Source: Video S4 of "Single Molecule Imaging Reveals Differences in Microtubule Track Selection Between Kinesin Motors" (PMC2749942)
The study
The authors image single fluorescent kinesin motors in live cultured COS cells by TIRF microscopy, and ask how motors from different kinesin families use the mixed population of microtubules in a cell.

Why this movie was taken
It is the two-colour recording for the Kinesin-2 family motor KIF17. The cell coexpresses KIF17(1-490)-3xmCit (green), a truncated, constitutively active KIF17 tagged with three copies of the yellow fluorescent protein mCitrine, and mCherry-tubulin (red), which labels microtubules. Expression is kept low so that single motors can be imaged. The view is a small region in the cell periphery, shown as one panel overlaying the two channels. The illumination angle was set to reach about 500 nm into the cell. The yellow line is not explained in the caption; in the paper's figures such a line marks the cell edge. Imaging was at room temperature (18-21°C). The printed clock runs from 0.0 to 9.9 s over 100 frames, about 0.1 s apart. No scale bar is shown.

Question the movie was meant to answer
How do the KIF17 signals behave over time, and where are they relative to the labelled microtubules?

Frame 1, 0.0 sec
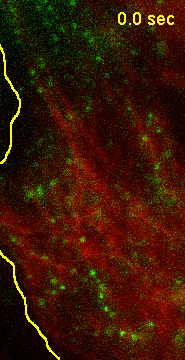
In this thin margin of a COS cell, microtubules serve as tracks for individual KIF17 motors. Normally, two KIF17 chains form a dimer whose heads step alternately, burning ATP, toward the microtubule plus end; in cultured cells like these, most plus ends point outward. The 1-490 truncation removes the tail that folds back to inhibit the motor and that helps bind cargo, so each dimer can walk without cargo, carrying up to six mCitrines. A motor held on a track shows as a spot, while freely diffusing motors blur into haze. The experiment asks which microtubules these motors use, since tracks in one cell differ in age, stability and tubulin modifications.

At the start, many discrete KIF17 spots already stand above the haze, so motors are probably bound throughout the periphery. mCherry-tubulin shows bundles running obliquely from the interior toward the margin, with some spots lying on them. Near the lower edge, several spots line up in a row where tubulin signal is weak, suggesting several motors sharing one track, perhaps a single microtubule too faint to resolve beside the bundles. Brighter spots may be several motors close together. One frame cannot separate walking motors from stationary ones.

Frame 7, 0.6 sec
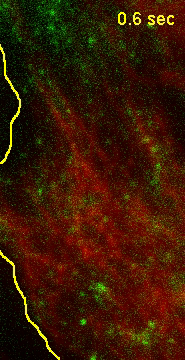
KIF17 motors are exchanging quickly between the bound and unbound states, and at least one appears to walk outward. On the outer part of the central mCherry-tubulin bundle, a dim motor shifts toward the margin by about one and a half spot widths over 0.6 s, the direction expected for a plus-end-directed kinesin if plus ends point outward here. In the row near the lower margin, most spots drop out without a clear advance, but one site stays lit in every frame and brightens at 0.6 s. A bright motor, or small group, close by stays put for about 0.5 s and is gone at 0.6 s, while another bright spot shows up nearer the edge.

The tubulin picture is a still repeated under every frame, so it marks where bundles lie but cannot show whether they move. Losing a spot within a frame or two most likely means release into the cytosol, though movement out of the illuminated layer, blinking or bleaching could contribute. The appearances are probably fresh binding, but a quick run from nearby is possible. Motors that stay still may be paused or stepping too little to resolve in this time.

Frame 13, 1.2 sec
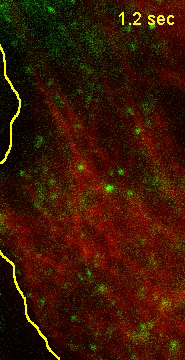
Several KIF17 motors have now bound, and some hold their places while others creep outward. Two sit one behind the other along the inner mCherry-tubulin bundle from about 0.8 s to 1.2 s, and the gap between them does not change. Another, where tubulin is faint, also keeps its position from about 0.9 s. A motor on the central bundle instead advances steadily toward the margin from 0.9 s, by roughly two-thirds of a spot width by 1.2 s. Farther out on the same bundle, the dim signal that was moving earlier lies farther outward again, although it is hard to follow through the haze.

Kinesin-2 motors elsewhere walk at several hundred nanometres per second, which in half a second should carry a motor about a spot-width. The still ones are therefore probably paused, slowed or blocked on crowded bundles, though a slow creep cannot be excluded.

Binding itself is abrupt: a much brighter spot appears beside the central bundle only at 1.2 s, probably a motor or small group landing. The bright site nearer the lower margin dims but persists, consistent with some motors leaving or mCitrines bleaching, while its neighbour near the edge disappears by about 0.8 s.

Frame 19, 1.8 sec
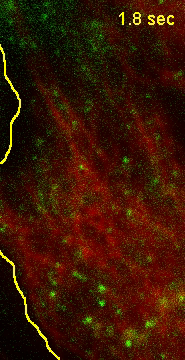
KIF17 motors keep swapping on the tracks, some rebind at the same place, and a few shift along their tracks. On the inner bundle, the two motors held one behind the other let go by 1.5 s. On the central bundle, the creeping spot fades by about 1.4 s, then a spot stands at nearly the same place at 1.7 s. That could be a new motor landing on a favoured site, the same motor blinking, or brief movement out of the illuminated layer. Farther out on this bundle, a dim motor advances toward the margin by more than a spot width between 1.2 s and the end of this interval, as an outward walk would.

The bright motor or group that landed beside the central bundle moves inward by about one spot width over 0.4 s and is gone by 1.7 s. Inward is unexpected for a plus-end motor if plus ends point outward, so either this track runs the other way or neighbouring motors exchange.

Near the lower margin, where tubulin signal is weaker, two KIF17 spots hold a fixed spacing from 1.4 to 1.8 s, so neither walks detectably. One is the long-lived site, which had dimmed but was never empty. Its recovery shows that bleaching alone cannot explain its changes, and motors probably join it.

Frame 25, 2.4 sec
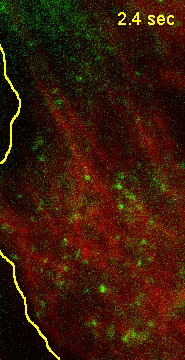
KIF17 motors keep binding and releasing within a few tenths of a second, but some sites hold signal much longer. On the border of the tubulin-poor area near the lower margin, one spot stays in place throughout, dims at about 2.0 to 2.1 s, and is bright again by 2.2 s. Bleaching alone cannot restore brightness, so either motors swap at this site or one blinks or shifts in depth; a favoured or obstructed stretch of a faint microtubule could hold them there. Since this site has not been dark in any frame so far, an immobile cluster of motors is also possible. Its closest neighbour is gone by 1.9 s, and other bright spots last only a frame or two, too briefly to show a walk.

On the central mCherry-tubulin bundle, a spot reappears slightly farther inward at 2.1 s and stays there to 2.4 s. The signal is lost in between, so a new landing is as likely as movement. Beside this bundle, several motors are bound close together by 2.4 s, probably from separate landings. The dim motor that was advancing on the outer part of the central bundle is lost by about 2.1 s, so the run was short.

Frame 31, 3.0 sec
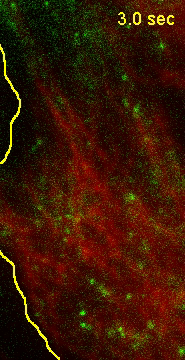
KIF17 motors are loading several at a time onto faint tracks near the lower margin, where bound spots form a curved row at 2.6 to 2.8 s. The inner end of this row has stayed lit from the start, so the change is new motors joining nearby. Recurrence strengthens the idea of a shared microtubule too weakly labelled to stand out, and one spot in the row creeps toward the margin by most of a spot width, slow enough to be a hindered walk. Nearer the edge, two motors hold their places late in the interval, the lower one after a single small outward jump at about 2.9 s. That could be a rapid step-run, but replacement by a newly landed motor fits equally well.

The long-lived site bordering the tubulin-poor area brightens at 2.5 s, dims by 2.7 s, and then spreads into a broader patch as another spot appears just outward at 2.8 s. Motors probably cluster and exchange along a short stretch here.

On the central bundle, the motor present since 2.1 s is gone by 2.7 s. A bright site beside it persists from 2.5 s, with fluctuating signal, and by 3.0 s several motors line the outer part of the inner bundle, so KIF17 also binds well-labelled tracks.

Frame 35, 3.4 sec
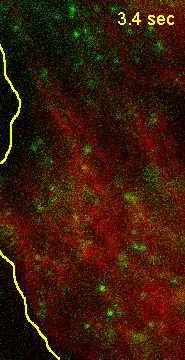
KIF17 motors continue to turn over around a few favoured sites, and one has now been emptied and refilled. Near the lower margin, the upper of the two held motors is gone by 3.1 s. The lower site brightens, loses its signal at 3.2 s, and regains a weaker spot at almost the same place by 3.3 s. A new motor landing probably explains this, though blinking of the original cannot be excluded.

The long-lived site bordering the tubulin-poor area persists and brightens by 3.4 s. A second spot appears farther inward at 3.2 s and is stretched along the bundle direction at 3.3 s. That could be stepping during the exposure or two adjacent motors, but no outward run follows.

On the inner bundle, signal lasts to 3.1 s, then appears farther inward. Because this is opposite to the expected outward walk, a fresh landing is likelier. The site beside the central bundle holds throughout, and two spots keep their positions on the central bundle itself at 3.3 to 3.4 s, so brief stationary binding also occurs on well-labelled tracks.

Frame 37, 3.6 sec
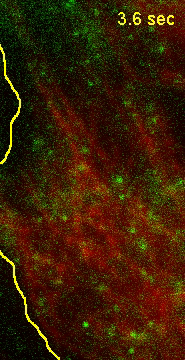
KIF17 motors leave some favoured sites while others load nearby, so bound motors are redistributed mostly by exchange over these two frames. Near the lower margin, two bright sites fall together by 3.5 s. The more inward spot disappears, while the long-lived border site drops to less than half its brightness but does not empty, and is still weak at 3.6 s. A neighbouring spot closer to the edge brightens at 3.5 s and stays put, while another landing just inward of it also holds into 3.6 s. Losses and gains this close together probably reflect independent release and binding, since no spot bridges the positions.

Beside the central mCherry-tubulin bundle, one spot blurs at 3.5 s and returns, dimmer, at nearly the same site, while a second on the bundle holds its place. Two spots appear abruptly at 3.6 s in the weakly labelled gap inward of this bundle, most likely new landings on a faint track, though a fast run into place cannot be excluded.

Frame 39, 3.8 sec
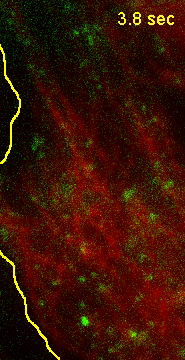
KIF17 motors load a faint track together and leave it almost at once, while motors at a nearby site hold on and become more numerous. At 3.7 s, three spots appear beside one already bound, forming a row along the inner border of the tubulin-poor area near the lower margin. By 3.8 s the row has largely dissolved, with weak signal at two positions. Discrete, aligned spots fit several motors on one poorly labelled microtubule better than one motor smeared by a fast run, and residence of about a frame leaves little time for a resolvable walk.

The bright site nearer the edge stays throughout, then brightens and broadens at 3.8 s. Additional motors have probably bound beside the first, although movement deeper into or out of the illuminated layer could also change its brightness.

The two spots inward of the central bundle largely fade by 3.7 s; a broader patch appears close by at 3.8 s, probably from new binding. Farther inward, a motor on the inner bundle holds its place from 3.7 to 3.8 s.

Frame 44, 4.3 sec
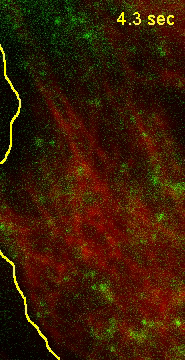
KIF17 motors empty the brightest site in the tubulin-poor area near the lower margin, while others gather along that area's inner border. The bright site holds its place to 4.1 s, with a second spot just inward that strengthens from 3.9 s. Their spacing barely changes, so neither walks detectably. The inner spot is lost by 4.2 s, when the brighter site has about half its signal, and that is gone by 4.3 s. Release of several motors probably explains this, although bleaching or movement in depth could contribute.

At 4.2 to 4.3 s, several spots form a cluster elongated along the border where the short-lived row stood at 3.7 s, around the site that has been lit all along. Its return strengthens the case for a faint shared track that motors repeatedly load. No spot bridges the emptied site and the cluster, so new landings are likelier than transfer.

The patch inward of the central bundle disperses by about 4.1 s.

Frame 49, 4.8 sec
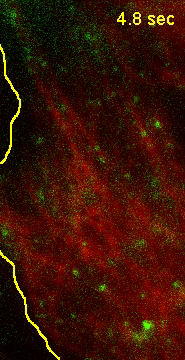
KIF17 motors add to a site deeper in the cell than the tubulin-poor area and build it into the brightest accumulation of this interval. The site has carried signal since the recording began; it dims at 4.6 s and roughly doubles at 4.7 to 4.8 s. So abrupt a gain suggests several motors landing close together, perhaps on a favoured stretch of a track; a shift in depth could add to it.

Along the border of the tubulin-poor area, the cluster thins by exchange: one spot holds at 4.5 to 4.6 s and is gone by 4.7 s, leaving mainly the long-lived site by 4.8 s. Nothing advances along the row.

On the inner mCherry-tubulin bundle, one spot keeps its place throughout this half-second, and another appears beside it at 4.7 s and stays. Prolonged holding therefore also occurs on well-labelled tracks, so weak labelling is not required for it. A bright spot between the central and inner bundles lasts only one frame, at 4.6 s, consistent with brief binding.

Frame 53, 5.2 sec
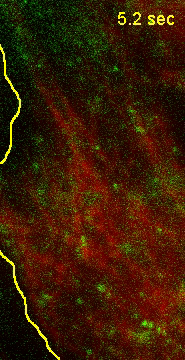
KIF17 motors disperse from the deep accumulation while single sites elsewhere keep their occupants. The bright accumulation fluctuates but holds position to 5.0 s, weakens at 5.1 s, and by 5.2 s breaks into several weaker spots close together, with the underlying site still lit. Staggered release from a clustered group explains this better than one motor walking off, though blinking or depth changes could contribute.

A motor just outward of it stays put from 4.9 to 5.1 s and has nearly gone at 5.2 s. Along the central mCherry-tubulin bundle, one spot holds throughout while its neighbour disappears by 4.9 s, and another lands nearby at 5.0 s and persists.

The site bordering the tubulin-poor area dims, then recovers at 5.2 s, again consistent with exchange. On the inner bundle, the spot that had held its place dims at 5.0 s and lies about a spot width farther outward by 5.2 s. A short outward walk fits, although the dim frame leaves room for a new landing. Toward the upper margin, dim spots stand within the haze and one drifts slowly until about 5.1 s, so not all of that signal is unbound motor.

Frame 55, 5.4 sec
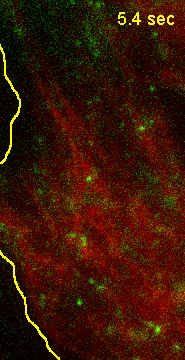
KIF17 motors land on several tracks almost at once and then keep their positions, so the visible changes are again mostly in occupancy. In the tubulin-poor area near the lower margin, a weak spot brightens at 5.3 s and stays fixed to 5.4 s, probably because more motors bind there. On the border just inward, the held spot weakens while a smaller one appears slightly toward the edge at 5.4 s. Both are present together, so a second landing fits better than one motor stepping outward.

A motor also appears on the upper part of the central mCherry-tubulin bundle at 5.3 s and persists, brighter, while the cluster lower on this bundle stays occupied. Between the central and inner bundles, a spot brightens at 5.3 s and is gone by 5.4 s. On the inner bundle, signal peaks at 5.3 s and dims in place.

Where the deep accumulation dispersed, one compact spot brightens at 5.4 s near a position still weakly occupied at 5.2 s, suggesting reloading, although blinking or depth changes could contribute.

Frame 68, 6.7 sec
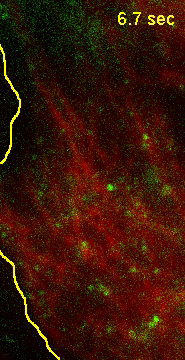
KIF17 motors walk slowly outward near the cell edge while others gather on favoured stretches, leave, and load them again. Close to the margin, one motor advances steadily by about one and a half spot widths to 6.2 s, and a dimmer one nearer the edge creeps outward until the end of the interval. At one to two spot widths per second, or roughly 0.3 to 0.5 µm/s if the spots are diffraction-limited, this is a plausible pace for a kinesin-2 below body temperature.

Along the inner border of the tubulin-poor area, the always-lit site is joined by an oblique row at 5.6 s, an elongated patch at 6.0 s, and a compact bright group at 6.5 s. A spot at the row's outer end draws inward toward this site from 5.4 to about 5.8 s; a short run on an oppositely oriented track or adjacent landings could explain it. The spot closer to the edge has lost its motors by 5.6 s.

Deeper in, several motors spread along a short arc at 5.6 to 5.8 s, then thin out; a bright group is back by 6.5 s and holds to 6.7 s.

The lower central-bundle site stays occupied with fluctuating brightness, whereas signal on the inner bundle peaks as a row at 5.6 to 5.7 s and then redistributes. The bright spot beside the central bundle at 6.7 s is probably a fresh landing.

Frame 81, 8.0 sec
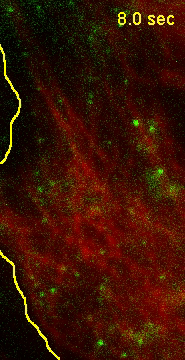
KIF17 motors now load both well-labelled bundles, and a few creep along their tracks. Beside the inner end of the central mCherry-tubulin bundle, the bright spot at 6.7 s becomes a group by 7.1 s, spreads at 7.4 s, lies farther toward the edge at 7.6 s, and has largely dispersed by 8.0 s. Within it, one spot moves outward by about a spot width from 7.1 to 7.8 s while another drifts inward, so short runs and exchange are probably mixed.

On the inner bundle, two sites fill strongly at 7.6 to 7.7 s and remain bright to 8.0 s. In the tubulin-poor gap between the bundles, a single spot stays near one place from 7.4 s and fades by 8.0 s, probably a motor paused on a faint microtubule.

Near the lower margin, the border row reappears at 7.1 and 7.8 s around its always-lit site, again thinning in between, while a spot closer to the edge holds from 7.4 s and dims. Another spot close to the margin creeps parallel to the edge by about a spot width from 7.0 to 8.0 s. The deep group disperses by 7.1 s, leaving its usual weaker signal.

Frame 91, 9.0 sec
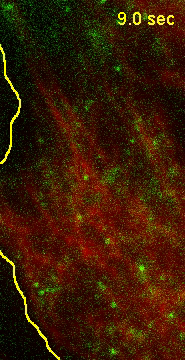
KIF17 motors keep one stretch of the inner mCherry-tubulin bundle loaded for the whole second, although its occupants probably change. The outer of its two bright sites stays put while its signal elongates at 8.3 s, weakens by 8.5 s, surges into a broad patch at 8.8 s and is faint at 9.0 s. The recovery rules out bleaching alone and suggests several new motors joined a favoured stretch, then mostly released.

Beside this bundle, on its margin side where tubulin is faint, a smaller spot holds one place from about 8.3 to 9.0 s, probably a paused motor. The group lying deeper along the bundle has gone by 8.2 s. Just outside the central bundle, one motor moves outward by about a spot width between 8.3 and 8.8 s, probably a short walk.

On the border of the tubulin-poor area, a second spot draws toward the always-lit site from 8.4 to 8.7 s, and the site then roughly doubles in brightness until 8.9 s before dimming in place. A motor walking outward and stopping there would fit, though a separate landing is possible. Nearer the edge, a short streak ending in a brighter spot appears at 9.0 s. It could be a fast run caught within one exposure, or several motors sharing a faint microtubule; one frame cannot decide.

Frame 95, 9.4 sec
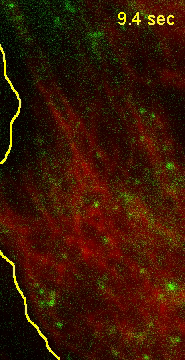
KIF17 motors near the margin are sharing one short stretch of the cell edge. The streak seen there at 9.0 s breaks into separate spots along the same line by 9.1 s, so several motors bound close together now look likelier than a single fast run. By 9.2 s another spot lies just beside this line and stays put to 9.4 s as others around it form a small hooked cluster. Farther along the edge, a further motor also holds its place from 9.2 s. Tubulin signal is weak here, so their tracks remain inferred.

Along the border of the tubulin-poor area, one spot is lost by 9.1 s, and another lasts only the 9.2 s frame slightly farther inward. The long-lived site beside them stays dim after its surge but never empties, so its steady remainder may be an immobile group.

Deeper in, a bright group appears at 9.3 s and is brighter, but displaced, at 9.4 s; a short run or an adjacent landing could explain this. A motor on the inner mCherry-tubulin bundle holds from 9.3 to 9.4 s, again without walking detectably.

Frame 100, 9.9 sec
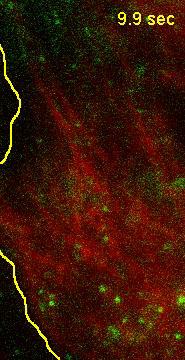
KIF17 motors end the recording as they began it, bound at scattered sites that fill and empty. The deep bright group holds its place to 9.6 s; at 9.7 s a brighter spot appears just farther inward while weak signal remains at the old site. This overlap favours an adjacent landing over a walk, as does the expected outward direction.

On the inner bundle, a spot closer to the edge joins the held motor at 9.6 s, brightens at 9.7 s and is lost by 9.8 s, again suggesting exchange. A group between the bundles, bright at 9.5 s, fades in place.

Along the border of the tubulin-poor area, two motors keep a fixed spacing from about 9.7 to 9.9 s. One of them is the site that has been lit in every frame, more persistent than single exchanging motors would predict; an immobile cluster is possible. The edge cluster disperses by 9.7 s, and one of its sites has refilled by 9.8 s.

KIF17 thus binds both well-labelled and apparently faint tracks, showing no clear preference here. Most spots come and go or hold still, but across the recording a minority moved steadily along their tracks by a spot width or more, so some motors do walk.

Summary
KIF17(1-490) lacks its autoinhibitory tail, so its dimers can bind microtubules and, as known from other work, walk toward plus ends using ATP. Bound motors appear as spots over a haze of mostly unbound ones. From 0.0 s, spots lie on the mCherry-tubulin bundles and in rows where tubulin is faint. The tubulin layer is a still repeated under every frame, so it maps tracks but cannot show their movement. Most detected spots last one or two frames. Of about 200 spots followed for at least five frames, about half stayed within half a spot width, and about 15% moved steadily by most of a spot width or more, usually at one to two spot widths per second. Examples are an outward creep on the central bundle at 0.9 to 1.4 s, a motor near the edge at 5.3 to 6.2 s and a slower one there at 4.9 to 6.9 s. Other sites never emptied: one on the border of the tubulin-poor area and one deeper in were lit in every frame, brightening as motors probably joined (the deep site at 4.7 s, the border site at 8.7 to 8.9 s). A separate site nearer the edge was bright at 1.6 to 2.0 s and 3.5 to 4.2 s, and empty by 4.3 s. Inner-bundle sites filled at 7.6 to 7.7 s and surged at 8.8 s. Haze near the upper margin fell by roughly a quarter, probably partly from bleaching.

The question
KIF17 signals mostly appear, hold for one to several frames and vanish, often recurring at the same sites; a minority shift along the tracks. Movements run both ways, with a modest outward excess, mainly along rather than across the tracks. With no scale bar, assuming diffraction-limited spots, typical speeds are roughly 0.3 to 0.5 µm/s; faster runs could be missed at 0.1 s per frame, and separate landings can mimic some shifts. Some signals lie on or beside labelled bundles (0.0, 2.4, 6.7, 7.7 s); others form rows or clusters where tubulin is faint (0.0, 2.6-2.8, 3.7, 4.3, 9.9 s), probably on poorly resolved microtubules. Spots are at most slightly enriched on brighter tubulin, little more than the same pattern shifted by a spot or two, so there is no clear restriction to bright bundles.

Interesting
1. Two sites near the lower margin stayed lit for all 9.9 s, unlike most spots. Immobile motor clusters, a favoured track stretch or a non-motor fluorescent body could explain this. Persistence is sure; the cause is a guess. Test with photobleaching of single sites, unlabelled control cells, and staining the same cell for modified tubulin.

2. The border of the tubulin-poor area repeatedly carries aligned spots (0.0, 3.7, 5.6, 7.1, 9.9 s), some drawing along it at 5.4-5.8 and 8.4-8.7 s. A faint microtubule could be the track, and opposite directions would suggest more than one. Confidence is moderate. Test with post-fixation tubulin immunofluorescence or super-resolution imaging of the same region.

3. Many motors hold still for several frames and the movers are slow. Motors may pause or be blocked on crowded tracks, or be slowed by the room-temperature imaging; replacement at one site could look similar. Confidence in pausing is low to moderate. Test with faster, calibrated tracking, a rigor mutant as a stationary control, and sparse purified microtubules to remove crowding.

